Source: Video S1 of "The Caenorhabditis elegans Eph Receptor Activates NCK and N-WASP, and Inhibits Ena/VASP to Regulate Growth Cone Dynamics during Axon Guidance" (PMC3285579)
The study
The authors ask how VAB-1, the worm's only Eph receptor tyrosine kinase, acts on the actin cytoskeleton during axon guidance. They use the PLM mechanosensory (touch) neurons, whose cell bodies lie in the tail, and combine genetics, protein-binding tests and live imaging.

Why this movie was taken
It is the wild-type reference, to be compared with growth cones of animals with altered VAB-1 signalling. It shows the growth cone of a PLM axon in a newly hatched first-stage (L1) larva, anaesthetised with tricaine and tetramisole on an agarose pad. The neuron is labelled with GFP from the touch-neuron reporter mec-4::gfp (zdIs5), shown here in grey; the GFP shows the shape of the cell, not actin or any guidance protein. Single panel, confocal microscope, one image every 30 s for 15 min. No clock or scale bar is visible in the frames seen, and the body orientation is not marked.

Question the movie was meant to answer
What shape does a wild-type PLM growth cone have shortly after hatching, and how, if at all, does it change over minutes?

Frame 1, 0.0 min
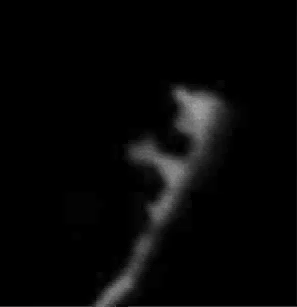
A PLM touch neuron is extending its anterior axon from the tail, with the growth cone at the tip exploring the way ahead. PLM axons normally run forward along the lateral body wall beside the epidermis, and they are still lengthening around hatching. In growth cones generally, actin polymerisation pushes out filopodia and thin lamellae, adhesion and retrograde flow decide which survive, and microtubules entering from the shaft consolidate the favoured direction. Guidance receptors bias this balance. Eph receptors often favour retraction or stopping, and the study asks how VAB-1 does this through actin. This wild-type cell gives the baseline.

The growth cone is already spread and branched. The narrow shaft widens into a broad terminal lobe bearing a short pointed process at its front corner. Behind the lobe, the cell holds out a stout side protrusion with a widened end, and further back a small bump that could be a starting or a withdrawing protrusion. All three project from the same flank, perhaps because of a local cue or substrate, though one frame cannot say. Cytoplasmic GFP is strongest in the lobe, probably because it is thicker there; very thin filopodia could go undetected. Whether any part is advancing is not yet known.

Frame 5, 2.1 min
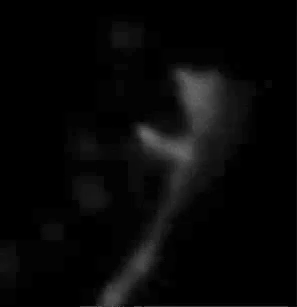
The growth cone is remodelling its edge within half-minute steps without advancing: its tip keeps the same distance from a bead in the shaft, so its small forward shift is animal drift. The small rear bump flattens within the first half-minute and stays gone, so it was probably a withdrawing protrusion. The side branch first pulls in slightly, then trades its widened end for a slender finger that curves forward and reaches further out than at the start by 1.6 min, before losing that gain. The terminal lobe loses its point, rounds up, then re-forms a pointed front corner by 1.0 min and ends as a wedge.

The largest change is behind the lobe. By 1.0-1.6 min the neck to the branch is more than twice as wide, filling part of the notch and extending as haze along the opposite flank; by 2.1 min it is narrowing again. The branch stays crisp and brightens meanwhile, so the whole cell has not simply blurred. A short-lived lamella is possible, but so is a tilt that defocuses the lobe's side. Such speed fits actin turnover, with local assembly and retraction competing; cytoplasmic GFP shows none of this directly.

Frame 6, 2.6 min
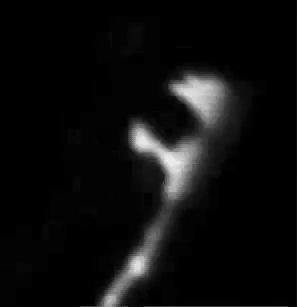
The growth cone keeps reshaping its protrusions without gaining ground: the terminal lobe's front edge lies no further forward, and the side branch reaches only slightly further out. The lobe's pointed corner now projects sideways, toward the same flank as the branch, and the lobe's rear margin slants more steeply. The branch has swapped its even finger for a swollen end on a narrow stalk, much as at the start, so the swelling seems to come and go. Local actin assembly at the tip, or cytoplasm shifting into it, could produce this; GFP cannot tell which.

The link between lobe and branch base is now faint and less than half as wide as at 2.1 min, probably a thin neck or a stretch lying out of the focal plane rather than a break. GFP signal has recovered throughout the cell, which fits restored focus rather than new GFP. The haze on the opposite flank has not brightened with it, so any lamella there has withdrawn, or the haze was only out-of-focus light. A bead in the shaft, already faintly present, stands out more clearly.

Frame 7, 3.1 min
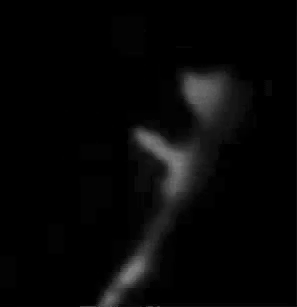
The growth cone pulls in or loses sight of its newest point while holding its overall position. The lobe's sideways corner is now blunt and closer to the lobe's body, leaving a wedge with a flat to slightly hollow front edge. Because the side branch's tip has hardly moved, drift alone does not explain this. A short-lived protrusion losing actin support and being drawn back by retrograde flow would fit, although the whole cell has dimmed and a thin point could have dropped below detection.

The branch keeps its length but is an even finger again, so its base and reach seem more stable than its outline. The swollen end has now disappeared along with the GFP dimming, as it did earlier, so its coming and going may be partly a focus effect rather than actin assembly or cytoplasmic flow. The shaft bead looks longer, perhaps cytoplasm redistributing, but blur could do the same. The axon shows no net advance.

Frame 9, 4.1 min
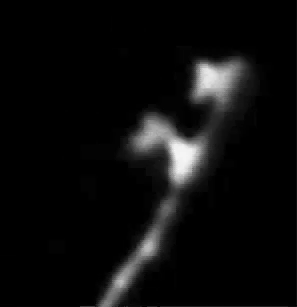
The growth cone is pushing out new protrusions around its terminal lobe and side branch, still without net outgrowth. The branch widens at its end by 3.6 min, then thins into a hook with its tip turned rearward. Because it widened while the cell was still dim, this corrects the earlier suspicion that its swelling mainly follows focus; local actin-driven spreading followed by partial retraction would fit better.

By 4.1 min the lobe has two front corners and a new corner on its rear margin, beside the branch, with hollow edges between them. In growth cones generally, such hollow edges can reflect tension between adhesion sites, though sharper focus contributes here. The neck to the branch base is visible again, confirming continuity. The base looks triangular and intensely GFP-filled, probably a thicker pool of cytoplasm, and has spread rearward along the shaft. The lobe and the shaft bead move forward with the animal and keep the same spacing, while the base moves forward less. The neck therefore lengthens by about a tenth because the branch site falls behind, not because the tip advances.

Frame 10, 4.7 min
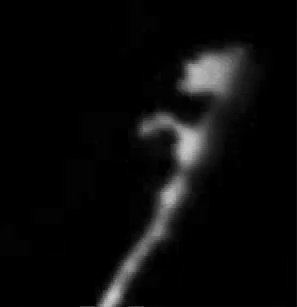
The growth cone is spreading its terminal lobe sideways while its side branch thins. The lobe, branch base and shaft beads all shift forward by similar amounts, again pointing to animal drift rather than outgrowth. Allowing for that drift, the lobe extends toward the branch's flank, with a small pointed process at its rear corner. Its hollow front edge has largely filled in to a slanted margin, blunting the front corner nearest the branch. Local actin assembly filling the space between protrusions would fit, though blur may exaggerate the smoothing.

The branch keeps its reach and rearward hook but loses its broad end, so this looks more like withdrawal of spread membrane than retraction of the whole branch. Its base narrows from a triangle to an oval. GFP dims in the lobe and base, yet a swelling just behind the base, faint before, brightens. Cytoplasm may be redistributing into the shaft, but a tilt in focus could also do this.

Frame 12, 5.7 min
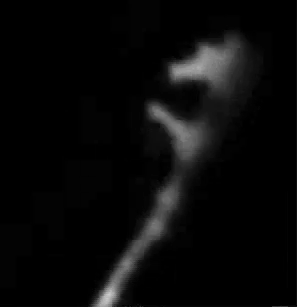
The growth cone converts its terminal lobe's short side process into a stout arm, while the neighbouring branch pulls back and reorients. The arm grows mostly in the first half-minute, then squares off at its end without reaching further; the shaft beads barely move forward, so drift does not explain it. Rapid actin assembly followed by a balance with retrograde flow would fit.

Over that same first half-minute, the branch loses its rearward hook and shortens to a knob on a thin neck. It then evens out and lengthens modestly, its tip swinging forward. Branch and arm may be competing for shared actin or membrane, but one coincidence cannot show this.

By 5.7 min the lobe's front corners have moved forward relative to the shaft beads compared with the previous minute, but only back to the spacing seen at 4.1 min, so the axon has not advanced. The swelling behind the branch base dims by more than a third in the first half-minute, about twice as much as the lobe and base, while the shaft behind it holds its signal. A transient pool of cytoplasm or cargo that disperses would fit, although focus may contribute.

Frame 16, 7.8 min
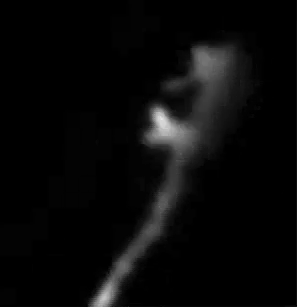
The growth cone keeps rebuilding its protrusions, and its leading edge ends slightly further back. By 6.2 min the terminal lobe fills the notch between its side arm and front corner to form a broad wedge. Within half a minute the notch reopens, leaving a thin front spike and a slimmer arm. The spike is lost by 7.2 min as the front flattens and withdraws. The shaft moves back less, so drift explains only part of this, and the small advance suggested at 5.7 min was not kept. A web of actin-driven membrane that failed to stabilise would fit.

The arm curves rearward and thins, but keeps its reach. The side branch shortens and thickens, then forks by 7.2 min as a rearward prong forms; both prongs persist at 7.8 min. The branch stays bright while lobe and arm dim, perhaps through cytoplasm pooling there or a tilt in focus. At 7.2 min a broad, continuous neck joins lobe and branch, so its earlier faintness was probably largely a focus effect.

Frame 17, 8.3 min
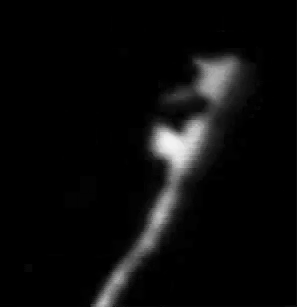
The growth cone withdraws the fork on its side branch within half a minute and gathers the branch into a short, stout knob. The shaft beads and lobe slip rearward by similar amounts, so drift explains most of the lobe's setback, but the branch's front prong falls back further and its rear prong is lost. Branch actin that failed to stabilise and was drawn in would fit. The knob's strong GFP may come from cytoplasm packed into a shorter volume, although sharper focus brightens most of the cell.

The terminal lobe again holds two front corners with hollow margins between them, consistent with membrane under tension between attachments. Its side arm keeps its reach but stays dim while the lobe brightens, so it is probably thin or out of plane.

The neck is now thick and bright beside the branch but faint and narrow near the lobe; the broad neck described at 7.2 min may therefore have been partly blur. Net outgrowth is still not evident.

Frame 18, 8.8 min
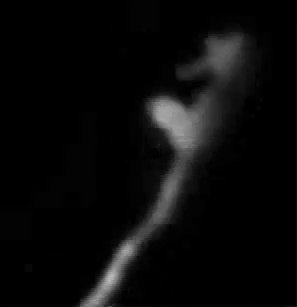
The growth cone re-extends its side branch within half a minute, turning the short knob into a longer, blunt club. The lobe's front, the notch between branch and neck, and probably a shaft bead all shift forward by similar amounts, so animal drift explains most of the apparent advance. The branch tip, however, moves further outward from the shaft than drift predicts. The withdrawal at 8.3 min was therefore a pause in a protrusion that can regrow from the same base, perhaps through renewed actin assembly at a site held by adhesion or microtubules.

The terminal lobe keeps its two front corners, while its side arm looks stouter and blunt-ended but reaches slightly less far once drift is allowed for. Arm and branch again change in opposite directions, though too slightly to show competition for material.

GFP falls sharply in the lobe, neck and distal shaft but less in the arm and proximal shaft, which suggests a focal tilt rather than cytoplasm leaving the tip.

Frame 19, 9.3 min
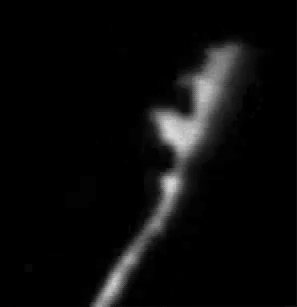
The growth cone tapers its side protrusions while the shaft just behind them swells, again without net outgrowth. Lobe, branch and shaft beads all slip back by similar amounts, so drift accounts for the apparent retreat. The side branch loses a little reach and changes from a blunt club to a pointed wedge with a hollow front margin. The lobe's arm is reduced to a faint, tapered remnant. Spread membrane being drawn in around persistent attachments would fit, probably through falling actin assembly and continuing retrograde flow.

The neck is now bright and continuous from branch to lobe, with a thickened patch beside the arm's base, so its dimness at 8.8 min was mostly focus. The shaft swelling bulges toward the branch's flank behind a thin, dimmer stretch of shaft. It sits where a swelling brightened at 4.7 min and had since flattened into the shaft, so this looks like one site filling again rather than a new structure. It could be pooled cytoplasm, cargo held there or an emerging protrusion; sharper focus exaggerates its brightness, but its squared shoulder suggests a real change in shape.

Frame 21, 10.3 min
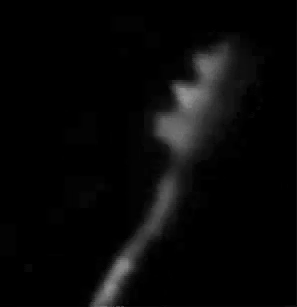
The growth cone first gathers its side protrusions into a compact mass, then carves that mass into three points on the same flank. By 9.8 min the branch has lost its projecting wedge, the arm is a mere corner, and the deep notch between them is largely filled, probably by actin-driven membrane spreading between the two as their tips withdraw. By 10.3 min the branch site bears a blunt knob, the arm site a sharp triangle, and the lobe's front a new corner. Once drift is allowed for, the knob has filled out toward the rear but, like the triangle, stands hardly further out than the mass did. The points emerge mainly because the margins between them sink inward. Membrane drawn in by retrograde flow around sites that hold, perhaps through adhesion, would fit better than fresh outgrowth.

Branch and arm shrink together here, which weakens the idea that they compete for material. The shaft swelling has smoothed away, so it was not a lasting new branch. The leading tip shows no clear advance, and GFP dimming, probably from focus, hides its thin edges.

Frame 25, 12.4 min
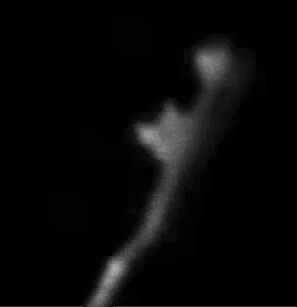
The growth cone consolidates its two side protrusions into one broad web and leaves the terminal lobe as a compact bulb on a narrow neck. By 10.9 min the branch has pushed its blunt knob out into a finger while the shaft beads stay nearly still, so this is real outgrowth. The branch keeps most of that reach as its base fills in, probably by actin-driven membrane spreading between branch and arm. The arm's tip shifts rearward more than the shaft does and persists as a short point on the web's front edge. By 12.4 min a notch sets off a GFP-bright branch tip.

The lobe loses its side corner and rounds up, while withdrawal of the arm exposes a longer stretch of neck. Its front briefly gains ground, then slips back, partly with drift, leaving no clear advance. Spreading is thus now concentrated behind the leading tip. A slight shaft swelling recurs at 10.9 and 11.9 min before smoothing away, so its loss by 10.3 min was not final.

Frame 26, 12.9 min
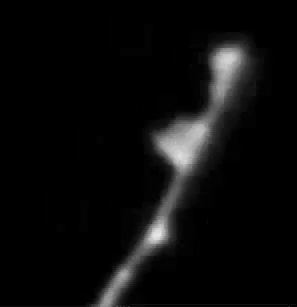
The growth cone draws in the last sharp point on its web and smooths it into a triangle, while its axon swells further back. The arm's remnant and the notch setting off the branch tip are both gone, and the branch corner itself stands about a fifth less far out than before. Actin support was probably lost at both points, with the web still anchored around the branch; sharper focus alone would be expected to make such points clearer, not erase them.

The lobe, web and shaft shift toward the opposite flank, the lobe most, so this is mostly animal drift with some straightening. The tip lies only slightly further from the shaft marks than before, which tilt could explain. The neck is now thick and bright, so its earlier thinness was partly focus.

The shaft swelling bulges toward the opposite flank at the bend in the axon, which was smooth half a minute earlier but carried a small bead at 6.2 min. Another bead persists, dimmer, behind it. Cytoplasm or cargo may have collected at the bend, or a varicosity may have formed there; GFP cannot distinguish these.

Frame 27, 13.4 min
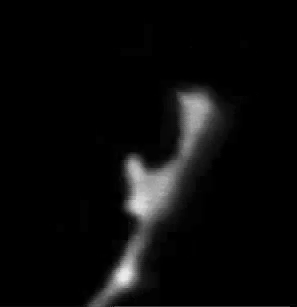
The growth cone rebuilds its side web within half a minute, pushing out a blunt finger that points forward alongside the lobe, while the leading tip gains no ground. The lobe, web and shaft swelling move rearward and toward the branch's flank by similar amounts, so the large displacement is mostly animal drift. The branch tip falls back much less and so has swung forward relative to the cell. A rounded, GFP-bright shoulder also bulges from the web's rear, while the margin between finger and neck becomes hollow. Actin assembly at separate sites, with membrane under tension between them, would fit; the smooth triangle at 12.9 min was therefore not a stable, consolidated web.

The terminal lobe changes from a rounded bulb into a wedge with a pointed front corner on the branch's flank, so its tip still makes new protrusions. Its distance from the shaft swelling is essentially unchanged. That swelling persists, probably as a varicosity travelling with the shaft's drift, but the older bead has probably left the field.

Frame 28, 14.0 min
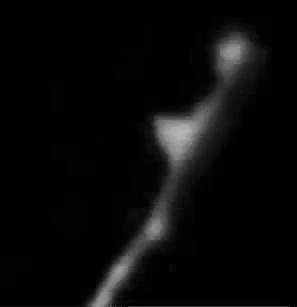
The growth cone takes down the web's newest protrusions within half a minute, and the leading tip again makes no clear advance. Lobe and shaft swelling shift forward and toward the opposite flank by nearly the same amount, so animal drift explains most of the large displacement. Allowing for that drift, the web's forward finger shortens and its rear shoulder disappears, exposing more thin shaft behind it. What remains is a triangle with a straight front edge and one outward corner, much like its shape at 12.9 min. Loss of actin support at the separate protrusions, with membrane left taut between the corner and the neck, would fit.

The terminal lobe rounds back into a bulb and loses its pointed corner, although dimming and blur could hide a thin point. The tip lies only marginally further from the shaft swelling. An elongated thickening now visible behind that swelling is probably the older bead, brought back into the field by drift.

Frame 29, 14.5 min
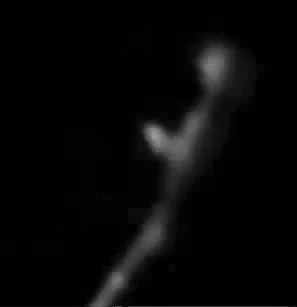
The growth cone carves its side web back into a distinct branch within half a minute, while its leading tip still makes no advance. The triangle's straight front edge becomes a deep notch between the neck and a blunt, forward-leaning finger. Shaft drift is too small to explain the notch. The finger reaches about as far out as the old corner, or slightly further, so most of the change is web withdrawn around a site that held. Retrograde flow clearing unsupported membrane while adhesion, or perhaps microtubules, keeps the branch would fit. The finger's tip now outshines the dimming lobe and shaft, either because it has thickened with cytoplasm or because focus has tilted.

The terminal lobe stays a rounded bulb without side corners and swings toward the branch's flank more than the shaft does. It lies slightly closer to both shaft swellings, so the marginal gain at 14.0 min was not kept; bending or tilt could explain this as well as true retraction.

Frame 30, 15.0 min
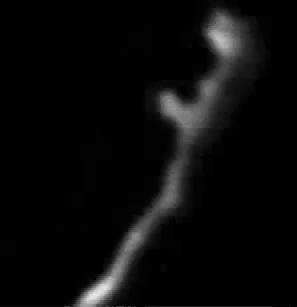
The growth cone starts another round of edge-building as the movie ends, still without advancing. Shaft swellings, branch and lobe all move forward together, so animal drift explains the large displacement; the lobe actually moves slightly less than the shaft. The rounded bulb becomes an angular lobe, with a blunt front point and a corner on the branch's flank. A small knob bulges from a neck thickening already present at 14.5 min. It lies just ahead of the branch, near where the side arm's remnant last stood, so it may be renewed actin-driven protrusion there, although sharper focus makes it clearer. The branch stays a blunt finger, slightly shorter and pointing more forward, and the notch persists. The intense GFP in the rear shaft probably reflects a thicker or better-focused stretch brought into view.

Over 15 min, this wild-type growth cone remains spread and branched, rebuilding its protrusions within half-minute steps, while the tip stays within about 6% of a constant distance from marks in its own shaft. The branch persists throughout but its site slips rearward by roughly 15% of that distance. Lasting adhesion that creeps back, or retrograde flow, would fit, but this movie cannot show VAB-1's contribution.

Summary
The PLM growth cone is an actin-driven exploratory ending on a microtubule-supported axon. In growth cones generally, assembly pushes membrane out, retrograde flow withdraws it, and adhesion decides what stays. GFP here shows only the resulting shape.

At 0.0 min the cell already has a spread terminal lobe and a stout side branch. It then rebuilds both within half-minute steps. The neck behind the lobe widens and thins again (1.0-2.6 min). The lobe grows several corners (4.1 min) and a side arm (5.7-8.8 min). The branch hooks, forks (7.2-7.8 min), shortens and regrows (8.3-8.8 min), merges into a web (12.4-12.9 min), and is carved back into a finger (14.5-15.0 min).

Animal drift causes most of the displacement. Measured against a bead and bend in its own shaft, the tip stays within about 6% of a constant distance for 15 min, with no trend. The neck lengthens, mostly by 4.1 min, because the branch site slips rearward, not because the tip advances. This assumes the shaft marks are not themselves travelling forward. Anaesthetised C. elegans VD motor growth cones advance 4-8.7 µm/h, or 1-2 µm in 15 min [PMC2762468]; without a scale bar, slow growth of that order cannot be fully excluded.

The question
This movie answers the question clearly for gross shape in this one cell, and partly for wild-type growth cones in general. The growth cone is spread and branched, with a lobed tip and blunt side protrusions mostly on one flank (0.0, 4.1 min). It is highly changeable: a side arm appears and is lost (8.8, 12.9 min), and the branch alternates between finger, club and triangular web (4.1, 8.8, 12.9, 15.0 min). By the end its lobe is narrower and its branch about a third shorter. In the companion movie, a growth cone with hyperactive VAB-1 stays a smooth, unbranched paddle for 10 min, although it drifts and dims too. Drift and focus therefore need not create such shape changes, and active VAB-1 may suppress protrusion, but this compares one cell with one. Thin filopodia and thin lamellae are not resolved, and anaesthesia may alter the dynamics.

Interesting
First, distinct protrusions arise almost entirely from one flank, and differ in lifetime. The side arm lasts about 5 min, like wild-type VD filopodia (4-5.5 min) [PMC2762468], whereas the branch persists for all 15 min. Adhesion or microtubules in the branch, a polarised cue or an obstacle opposite could cause this. I am confident of the pattern, but not of its cause. It could be tested with marked body orientation, many animals, and actin, adhesion and microtubule reporters.

Second, the branch site slips rearward by roughly 15% of the distance between tip and shaft mark while the tip holds station. Retrograde flow dragging a weakly attached branch, or filling of its base from behind, would fit. My confidence is moderate, because tilt could mimic part of it. The stationary tip may be a pause: PLM growth cones become fewer from 1 to 16 h after hatching, and outgrowth stops between 7 and 16 h [PMC11642917]. Z-stacks over hours, registered to an epidermal landmark, would test both.

Third, swellings come and go at recurring places in the shaft: just behind the growth cone (4.7, 9.3 min) and at the axon's bend (12.9 min). They may be pooled cytoplasm, transported cargo or nascent protrusions. I am fairly sure they are real, but not what they contain. Membrane, mitochondrial and vesicle markers imaged with a cytoplasmic reference would distinguish these possibilities.

